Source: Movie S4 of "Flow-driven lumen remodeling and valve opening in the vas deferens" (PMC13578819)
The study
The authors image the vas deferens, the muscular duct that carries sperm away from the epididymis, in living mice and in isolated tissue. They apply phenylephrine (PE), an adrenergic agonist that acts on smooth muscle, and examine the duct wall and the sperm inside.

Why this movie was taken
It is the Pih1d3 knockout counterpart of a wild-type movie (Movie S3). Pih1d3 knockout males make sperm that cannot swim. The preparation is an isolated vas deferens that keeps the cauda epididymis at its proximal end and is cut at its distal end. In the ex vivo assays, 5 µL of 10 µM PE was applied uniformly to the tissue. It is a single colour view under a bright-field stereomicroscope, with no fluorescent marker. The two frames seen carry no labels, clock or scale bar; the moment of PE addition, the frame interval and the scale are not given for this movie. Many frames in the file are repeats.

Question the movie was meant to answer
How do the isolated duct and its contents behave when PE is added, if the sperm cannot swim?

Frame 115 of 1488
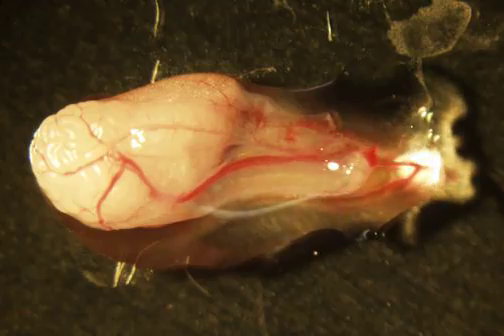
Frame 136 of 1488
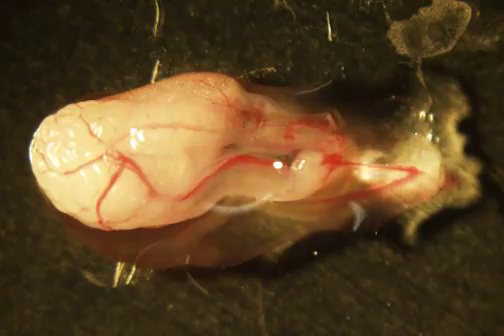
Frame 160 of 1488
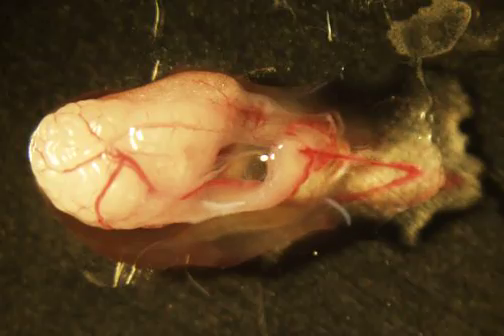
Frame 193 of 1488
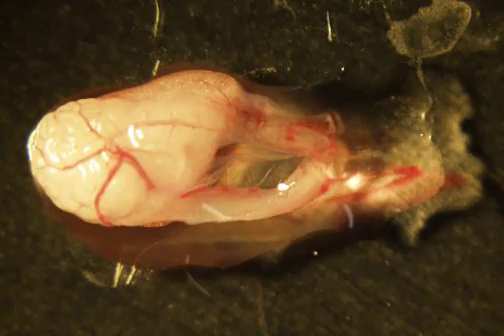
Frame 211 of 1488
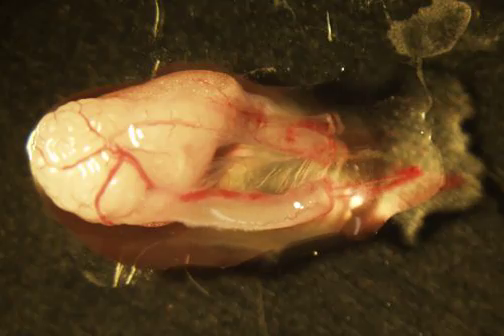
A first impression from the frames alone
Shortening and the obvious outflow are separate in time. Frames: the duct loses about two-fifths of its visible length between roughly frames 94 and 136. The clear mass appears only shortly before frame 859 and then grows smoothly while duct length stays constant. Repeated frames prevent conversion to seconds, but the order is secure for this mass. Inference: longitudinal shortening may not itself drive outflow. A slower circular contraction, yielding of a viscous plug, late input from the cauda, or swelling of material outside the duct could set the delay. Nerve-released noradrenaline adding to the direct effect of PE could also give a fast and a slow component.

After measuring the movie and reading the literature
Duct shortens first, then releases its contents
After an adrenergic drug, an isolated mouse sperm duct with non-swimming sperm shortens almost at once and only later releases a thin cloudy stream and then a thick plug; the one comparable wild-type movie shows the same lag, and in both a second, smaller shortening comes around the time outflow starts.

The cause of the delay is untested: no movie here records lumen diameter, pressure or a luminal dye, and none removes the cauda or blocks tone. What can be judged is the order of events, in two isolated ducts, one knockout and one wild type.

In both, the duct shortens quickly after PE and visible turbid outflow comes later. In the knockout Movie S4 the midline falls from about 223 px at frame 91 to 154 at frame 136 and about 141 at frame 160, a loss of 31-37% (hand-read). A dense mass bulges at frames 835-847 and enlarges to the end, while the rim stays within 3 px until the mass covers it at about 1240.

Two points go against the first reading. First, the mass is not the first outflow: streaks leave the cut end from about frame 515 and slide back along the wall. Optical flow there rises strongly and subsides as the plug appears, over a still background. Blood appears earlier still, at about 440-466. Second, length is not fixed after 136: the duct relaxes and re-shortens by about 6% between 316 and 556, around the onset of streaming (coarse tracker; finer re-run failed).

Wild-type Movie S3 has a clock. Its duct shortens within 4 s, pauses, shortens again between about 15 and 25 s, and releases clear turbidity from 16-18 s, continuing once length is stable. A faint rise at 10-14 s is ambiguous. S3 gives a spreading cloud and no cohesive plug, so thin-then-dense release rests on one movie. In vivo, S1 whitens after straightening; S2 is unclear because the two overlap.

The broad account is a biphasic contraction emptying a viscous column through a narrow distal lumen. Fast and maintained PE contractions are published for mouse vas. Onset coincides with renewed longitudinal shortening in 2 of 2 ducts, which favours the authors' reading; only late growth at constant length points to another force, such as circular tone or caudal pressure.

The paper states that in vivo transport becomes detectable once contraction stabilizes, and that ex vivo rapid contraction precedes progressive shortening and efflux; the Fig. 1E caption marks cut end and efflux front. The main figures could not be opened; supplementary Fig. S1 shows strain only. The lag is thus ordinary and mostly reported. What remains is its knockout timing and late extrusion at constant length. Hidden outflow during frames 97-250, and weak streaming up to 445, are not excluded.

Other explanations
Untested causes, not exclusive:
1. Slow circular after fast longitudinal contraction, ~35% as main cause: for, delayed circumferential PKA in the source text; against, no diameter measurable.
2. Yielding/transit of a viscous column, ~35%: for, thin stream precedes a cohesive plug in S4; against, S3 shows no cohesive plug, and there is no luminal marker.
3. Second longitudinal shortening itself drives onset (the paper's reading), ~30%: for, coincidence in 2 of 2 isolated ducts; against, plug/cloud continues at constant length.
4. Late supply from the cauda, ~15%: for, cauda outline changes in S4, white fluid arrives from proximal side in vivo; against, not separable here.
5. Swelling outside the duct instead of outflow, ~5%: against, streaks originate at the cut end and the plug extends from the rim.
6. Some outflow from the start, hidden in frames 97-250, ~20%.
7. Noradrenaline release adds the slow component: published for PE (PMC9546997), untested here.
8. Sampling/splice artefact of the order, ~3%: against, S3 repeats it with a clock.

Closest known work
Nearest: PMC13578819 (source, opened): same preparation; rapid contraction, then progressive shortening and efflux; in vivo transport once contraction is stable. Left as new: knockout timing, thin stream before plug (1 movie), late growth at constant length. PMC9546997 (opened): mouse vas, PE gives fast then maintained contraction, both blocked by prazosin, with noradrenaline release; tension only, no outflow. PMC3749770 (opened, passages): review on differing pharmacology and timing of longitudinal and circular layers; no outflow imaging. PMC11377391 (search abstract only): biphasic nerve-evoked contraction; no outflow.

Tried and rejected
Outflow starting only near 859: rejected by streaks from ~515. Constant length from 136 onward: rejected. Bright-pixel threshold for the plug: counted blood glare, and fell from 2056 to 1731 over frames 700-820 before rising; change from frame 805 used instead. Sub-pixel tracking failed on a library argument. S3 cauda-edge detector jumped at glare and the S3 lower-right turbidity window stayed almost flat (8 to 15); junction and rim tracks and the upper-right window were used. In vivo S2 as a clean repeat: withdrawn, because straightening and whitening overlap.

